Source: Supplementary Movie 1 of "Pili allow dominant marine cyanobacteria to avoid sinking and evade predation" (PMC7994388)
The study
The authors ask what type IV pili, long thin cell-surface filaments, do in purely planktonic marine cyanobacteria. They compare wild-type Synechococcus sp. WH7803 with a mutant in which the pilin genes pilA1 and pilE are replaced by a gentamicin cassette.

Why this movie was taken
It is the wild-type recording of a pair; the matching movie shows the pili mutant. Cells in liquid were drawn into a sealed square glass capillary (1 mm inner width), held vertically and left to settle for 30-60 min before recording. Imaging is dark-field with white LED ring light: cells are unlabelled and appear as bright spots on a dark background. Single panel, no tracks drawn. Recorded at 1 frame per second; the printed clock runs from 1 to 120 s. Scale bar 50 µm. Which side of the frame is down is not stated; presumably the bottom.

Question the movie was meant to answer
How, if at all, do wild-type cells move in still liquid, and is there any overall direction or speed to that movement?

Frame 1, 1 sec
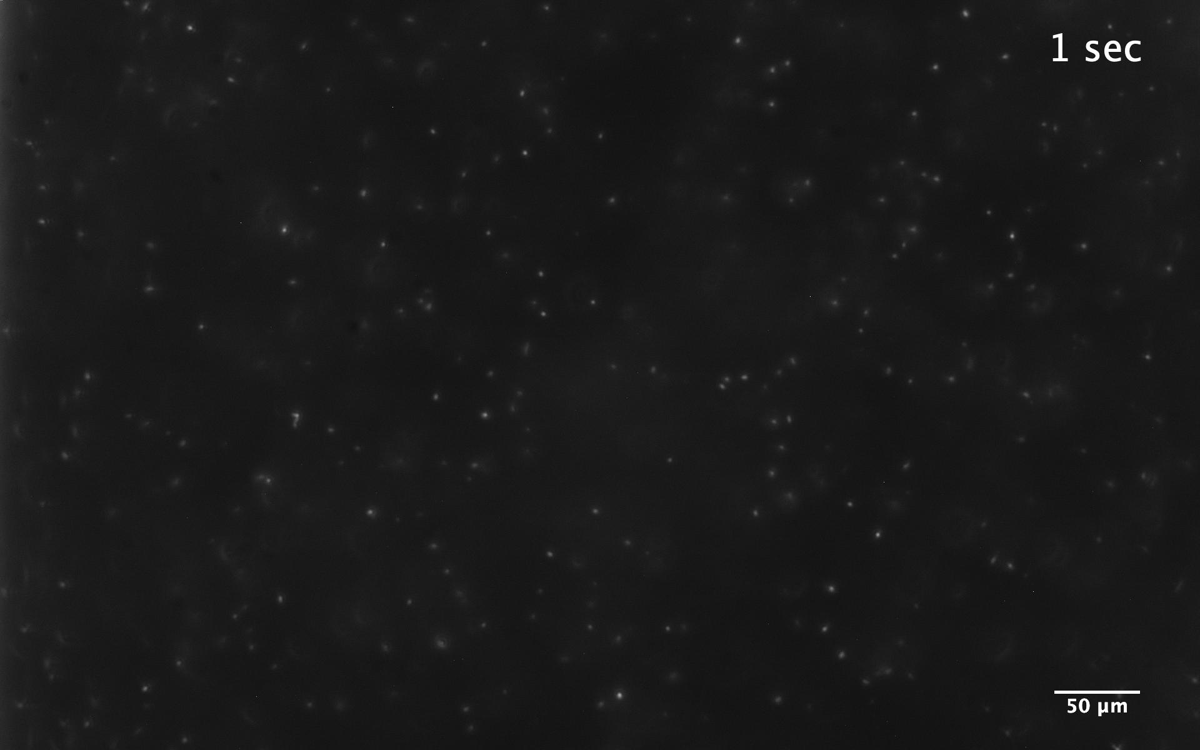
The subject is a population of Synechococcus WH7803, a unicellular marine cyanobacterium about 1 µm across that drifts in the open ocean and harvests light for photosynthesis. This wild type carries the pilin genes pilA1 and pilE, whose products are thought to build type IV pili. In other bacteria these filaments extend and retract to pull cells over surfaces, but a planktonic cell rarely has a surface to grip, so what they do here is the open question. Pili might propel the cell, tether it to its neighbours or add drag that slows sinking. They are far too thin to see here, so only their effect on cell movement can be read. Without any such effect, a cell this small should jitter by Brownian motion and sink very slowly, probably well under 0.1 µm per second; residual convection could easily carry it faster.

After the settling period, the cells remain suspended throughout the field. Most are single points, and the sharp and blurred ones lie at different depths. A few sit close together, including one bent group that may be attached cells or a dividing chain. There is no obvious gradient or large aggregate. One frame cannot show whether they are drifting, sinking or still.

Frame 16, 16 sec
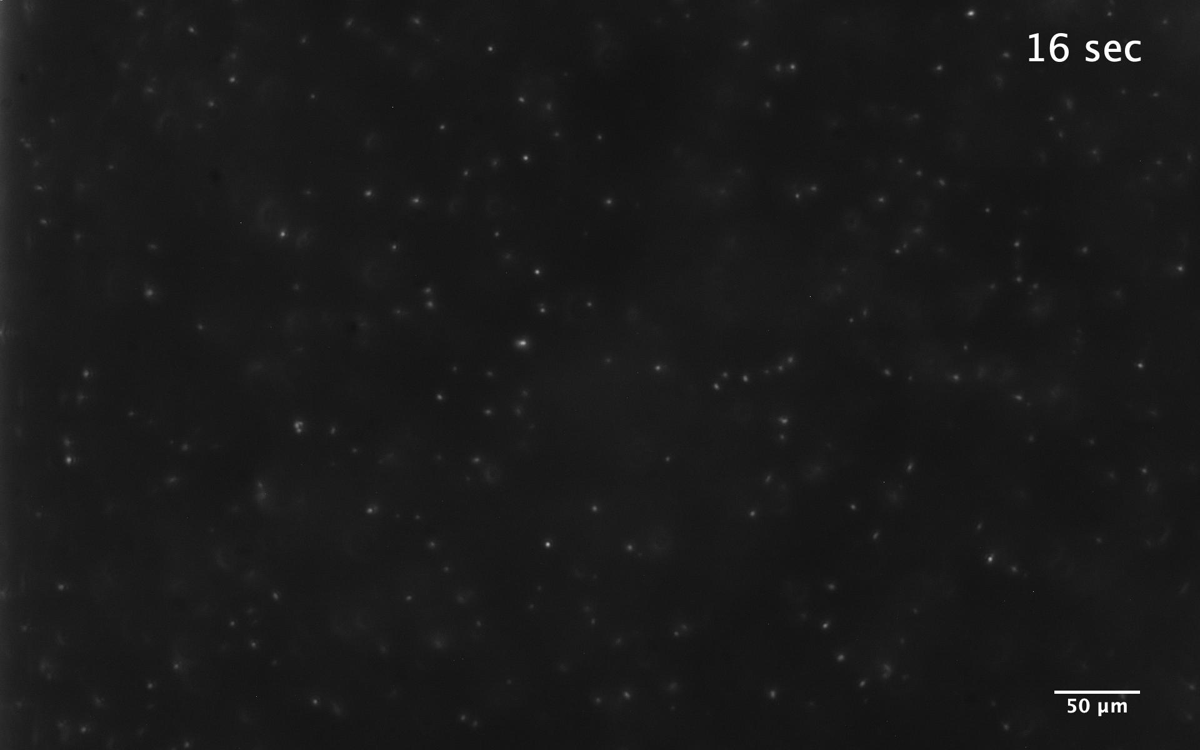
The wild-type cells hover, jittering with no shared direction. Over 15 s most cells that can be followed end within a few micrometres of where they began, and neighbours step in different directions, so up, down and sideways moves roughly cancel. That fits Brownian motion for a 1 µm cell, which would be expected to wander a few micrometres in this time. No cell makes a sustained run, so nothing suggests pili-driven propulsion, and any common sinking or convection is probably below about 0.1 µm per second. A slow drift could still emerge over the full two minutes, and buoyancy from pili cannot be judged without the mutant.

Some cells sharpen and others fade in place, probably as they diffuse through the focal plane. Two cells about 9 µm apart converge until they overlap, which could be contact or just alignment at different depths. The bent group stays together but changes outline, as attached, tumbling cells would.

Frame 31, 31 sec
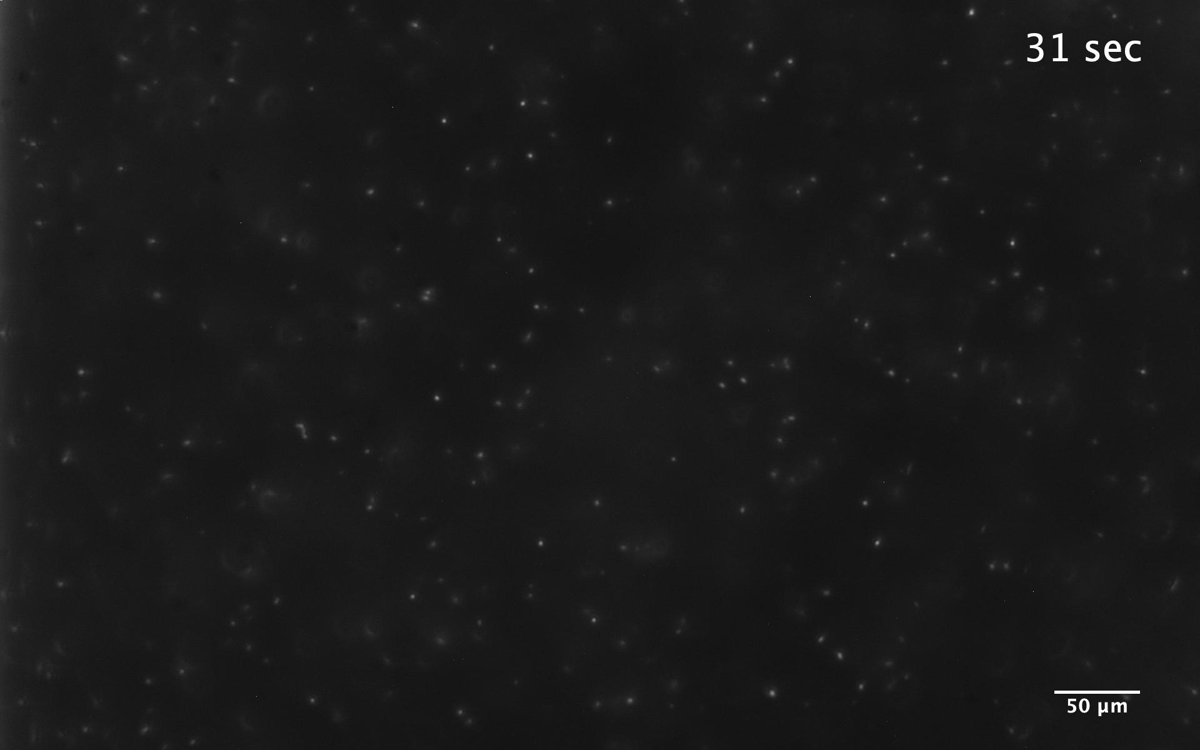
The wild-type cells keep hovering in place, and a second 15 s window still shows no shared drift. Those that can be followed end mostly 2-5 µm from where they were at 16 s, with neighbours going up, down or sideways; averaged by eye over a few dozen, the steps nearly cancel. Thermal collisions alone would move a 1 µm cell about this far, so pili need not be pushing anything. Nor do the pili seem to pin cells to a fixed network, since neighbouring cells change spacing freely.

The bent group stays within a few micrometres but turns and opens from a compact clump into a hooked line of what look like several joined cells. That strengthens the case for physical attachment, probably daughters that have not separated, though pilus or mucus bridging is possible. Two cells above it stay close, their gap fluctuating before narrowing from about 7 to 4 µm; chance diffusion explains this as well as tethering.

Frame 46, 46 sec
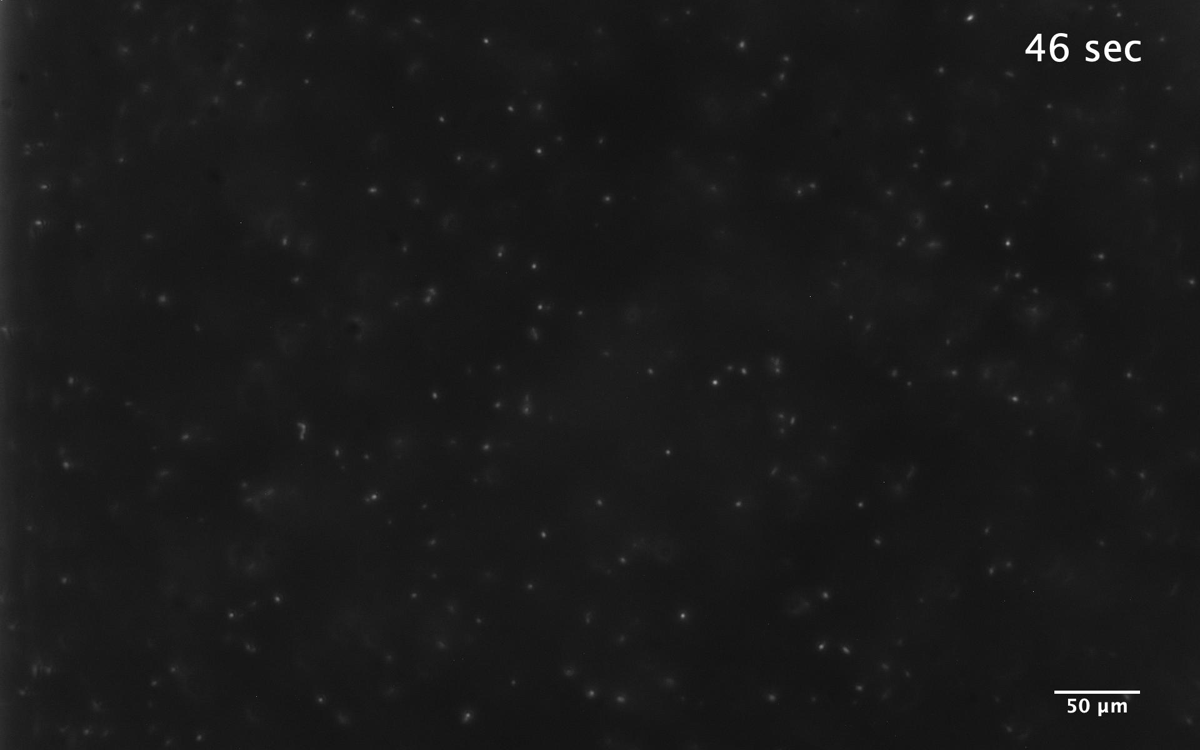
The wild-type cells are still only diffusing, and a third 15 s window shows no drift emerging. Most cells that can be followed end 1-6 µm from where they were, a few up to about 10 µm, with a root-mean-square step near 4 µm. That is somewhat less than the roughly 5 µm expected of a bare 1 µm sphere in water, as cells that are longer than 1 µm or carry extra drag would show. Their vertical steps cancel almost completely, leaving sinking, rising or convection below what this window can resolve, probably under 0.1 µm per second. Pilus extension and retraction, if it is happening, gives these cells no sustained thrust in open liquid.

Three neighbouring cells test the tethering idea. Two close from about 13 to 6 µm, then part again to about 9 µm, while the trio opens from a triangle into a shallow line. Cells that pass this near without joining or reeling in are more likely independent diffusers, although a long slack link cannot be excluded. The hooked group, by contrast, holds together and turns in place, which further supports physical attachment.

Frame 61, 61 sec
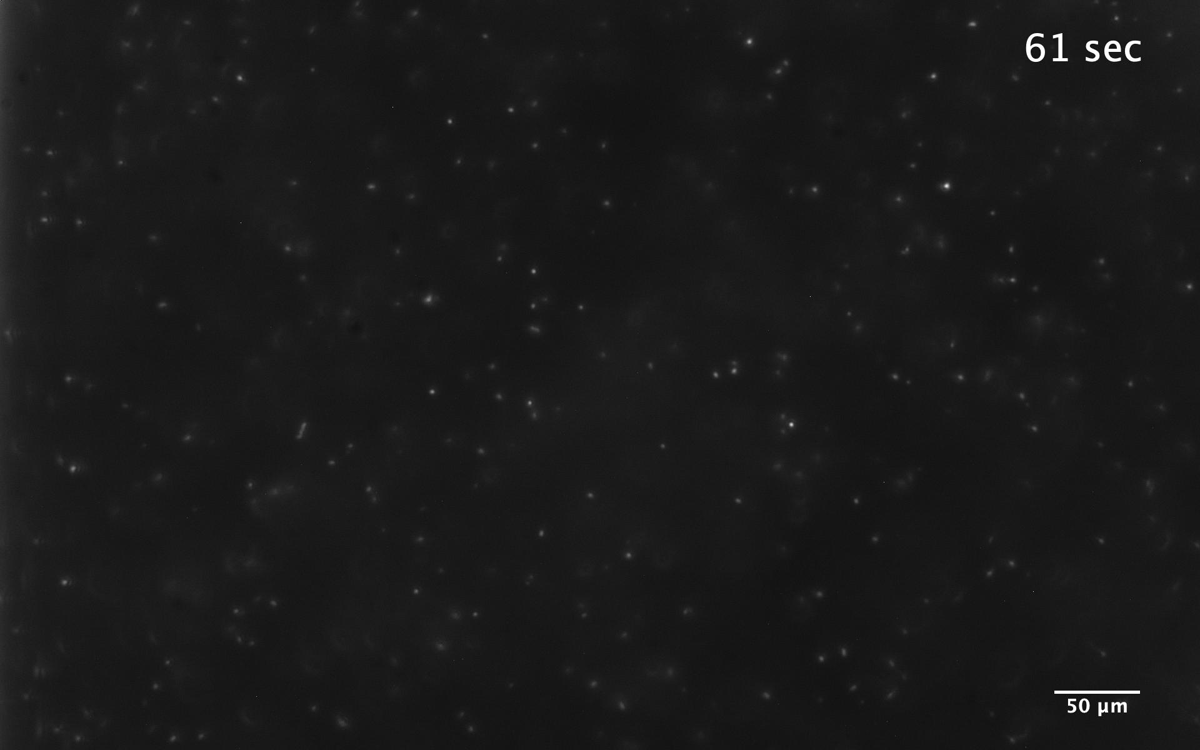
The wild-type cells remain suspended halfway through the recording, still wandering diffusively with no field-wide drift. Most cells that can be followed end within about 6 µm of their starting points, without sustained runs. One nuance appears: cells in the upper right lean downward, by about 1 µm on average, while those near the centre lean upward by slightly less. Weak convection could cause this, but with a few dozen cells in each region chance is not excluded; a whole-population fall or rise would not give opposite signs.

Within the trio, two cells close from about 9 to 4-6 µm in the first five seconds, then stay near one another as their line turns. Slow diffusion makes 10 s of proximity unremarkable, so this does not call for a pilus link. The hooked group now presents as a straight, short line about 10 µm long, consistent with a joined chain flexing or seen from another angle.

Two cells, one in the upper right and one right of centre, go from dim, elongated shapes to bright, round spots within a few seconds with little sideways movement. That is what a short rod or a dividing pair would do as it tumbles end-on to the viewer.

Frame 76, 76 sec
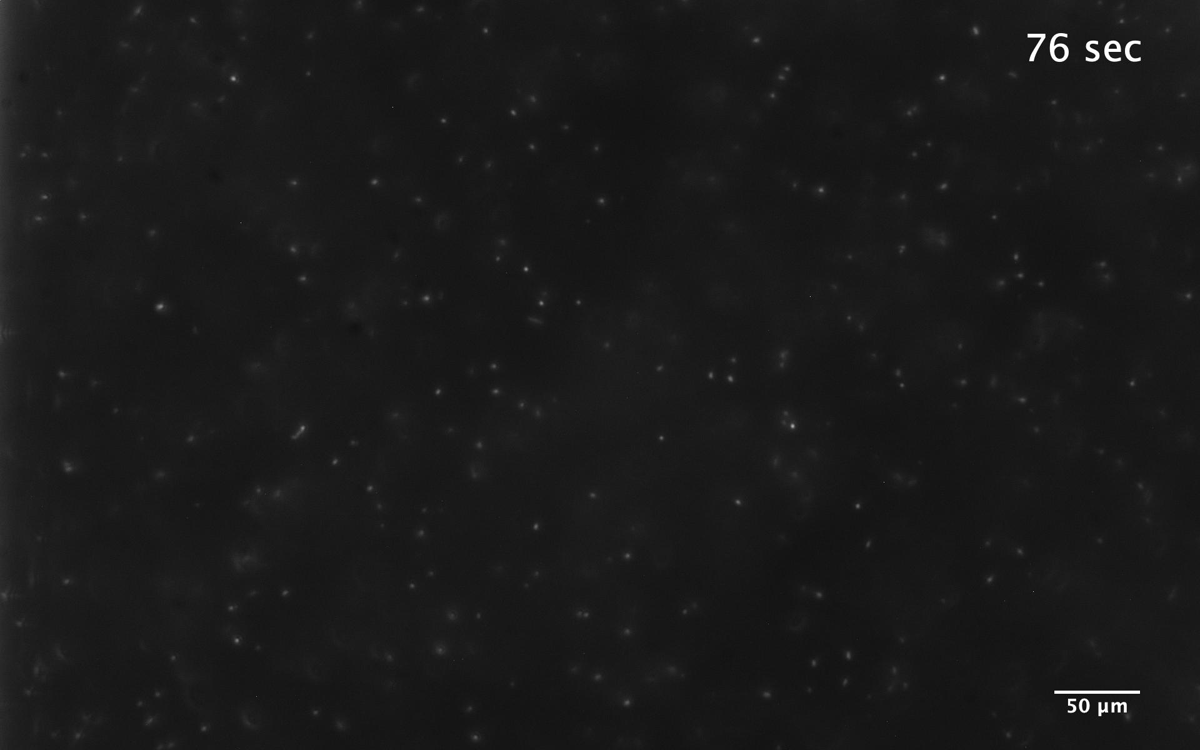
The wild-type cells still wander diffusively, and as a whole they neither sink nor rise. Most that I can follow end within about 6 µm of their 61 s positions, and across the field any common vertical speed stays below 0.05 µm per second. Cells near the centre, however, again lean upward, now by about 1.7 µm on average (0.1 µm per second), with roughly three in four ending higher than they began. Cells in the upper right instead step sideways and no longer descend. A repeated rise confined to one region suggests slow liquid circulation more than propulsion or buoyancy of the whole population, though the pattern is not steady everywhere.

Spacing again argues against tight pilus links. In the upper right, one cell moves from roughly 5-8 to 12 µm from one neighbour while the gap to another narrows from about 17 to 11 µm. The hooked group, by contrast, remains one bent line, foreshortening only slightly (end to end about 9 to 7 to 8 µm) while one end swells into a bright spot, as a joined chain would if its end cells tilted toward the viewer.

One upper-right cell dims, flares and dims within seconds while staying sharp, and is drawn-out when dim and round when bright. An elongated or dividing cell tumbling in the ring light explains this better than a focal crossing.

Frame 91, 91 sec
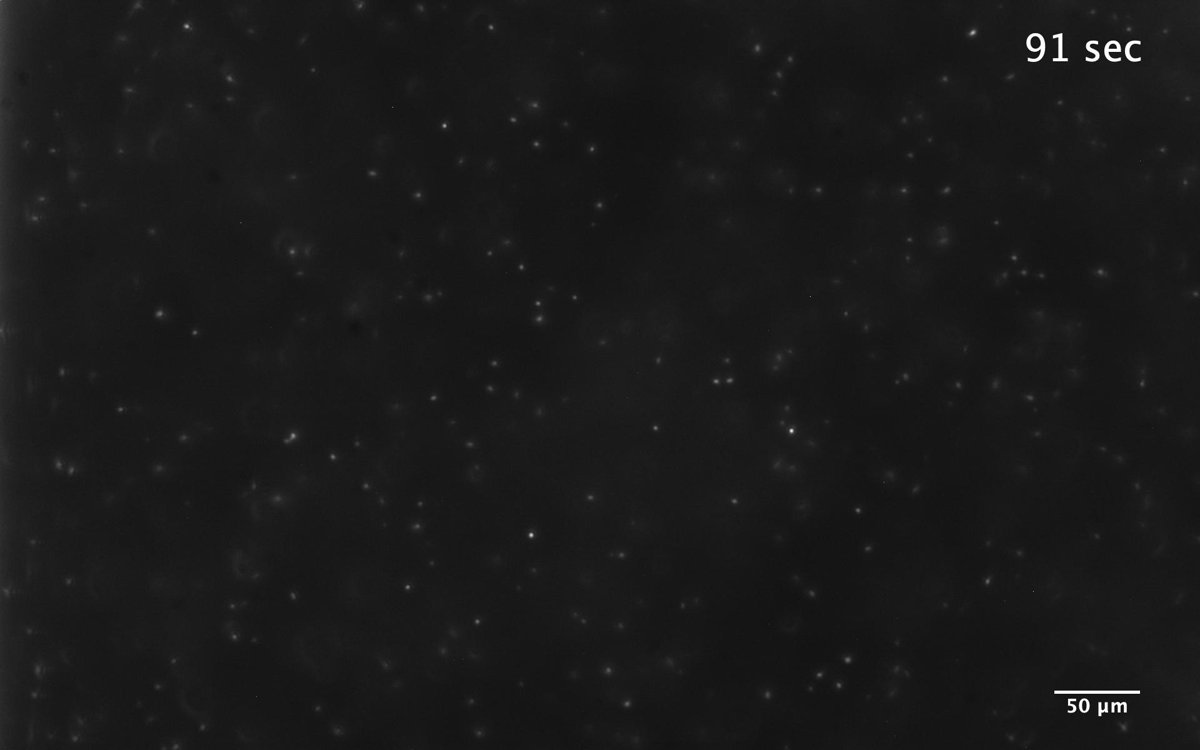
The wild-type cells still diffuse without swimming or sinking. Most end 1-5 µm from their 76 s positions, and a few move about 10 µm. Their vertical steps average to about 0.02 µm per second upward, hardly beyond chance, and their sideways steps show no common lean across the field.

The spread, about 3.8 µm root-mean-square, is somewhat below the roughly 5 µm expected of a bare 1 µm sphere. Pili adding drag could slow diffusion this way, but so would size: many cells look elongated or paired, and a body with the drag of a sphere nearly 2 µm across would diffuse this slowly without any pili.

Just right of the field centre, two cells narrow their gap from about 11 to 7 µm without visibly touching, again compatible with chance. The hooked group drifts about 6 µm as a unit while bending and shortening slightly, as a joined chain would. Near the upper middle, a faint streak condenses into a brighter point, probably an elongated or dividing cell turning end-on, though refocusing could contribute.

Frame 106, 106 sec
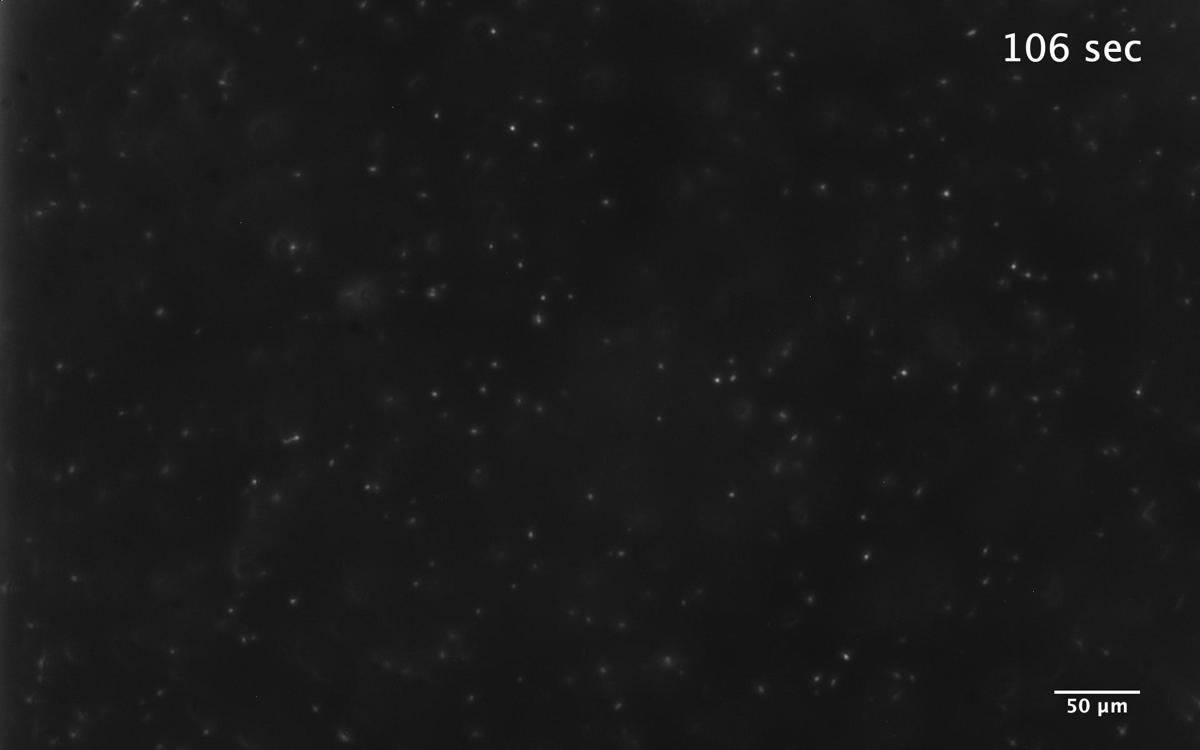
The wild-type cells go on diffusing with no swimming and no population-wide sinking or rising. Vertical steps average only about 0.015 µm per second and sideways steps about zero. That balance hides two opposed regions: cells near the centre rise by about 1.3 µm on average while those in the upper right descend by about as much, each near 0.09 µm per second. The same opposition appeared between 46 and 61 s, which fits a slow circulation of the liquid, or cells of slightly different density; neither needs active movement. The spread repeats at roughly 3.8 µm root-mean-square, still below that of a bare 1 µm sphere, but elongated cells could account for it, so it cannot show that pili add drag.

Pair spacing again looks independent. Above the field centre, two cells stay about 8-9 µm apart, then part to about 13 µm; the pair right of centre stays about 8-9 µm apart. A cluster of at least three cells in the upper left-centre stays within several micrometres while its members shift around one another, which slow diffusion at different depths can produce without a link. Farther left, the hooked group, still a short line about 8 µm end to end, stays together, as a physically attached chain would.

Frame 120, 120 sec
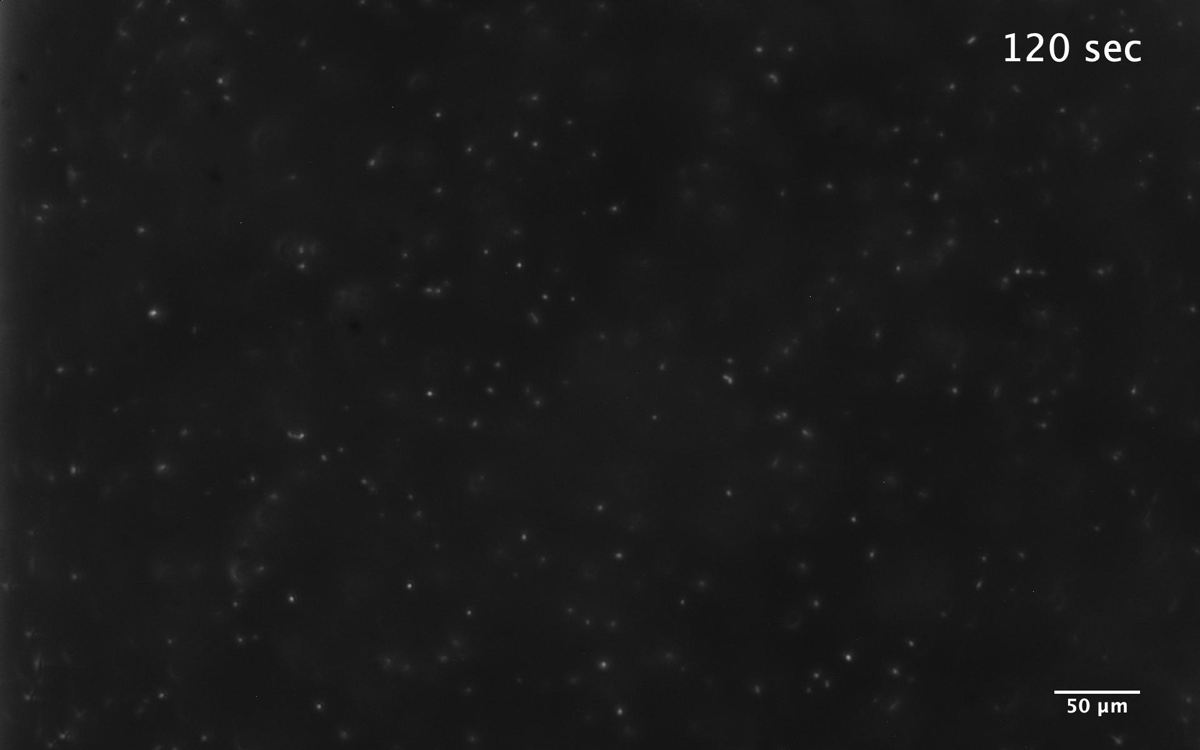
The wild-type cells end the recording as they began, suspended and diffusing. Over these 14 s their average vertical movement is slightly upward, at most about 0.04 µm per second and nearer zero for the brightest cells, so there is no sign of common sinking. The spread is again about 3.9 µm root-mean-square. No window showed a swimming run, so pili give these cells no visible propulsion. Whether pili keep them up stays open: a bare 1 µm cell may sink at only a few hundredths of a µm per second, so the mutant must show the difference.

Two pairs meet. The pair right of centre closes from about 9 µm until the cells touch or overlap by about 115 s, and they stay together, turning, to the end; a pair near the top also merges in projection. Chance meeting, depth overlap or sticky pili all fit, and two encounters among many cells that keep passing freely do not favour one of them. The joined chain bends but holds together, while a bright spot left of centre stretches into a short tilted line, probably a dividing or paired cell turning side-on.

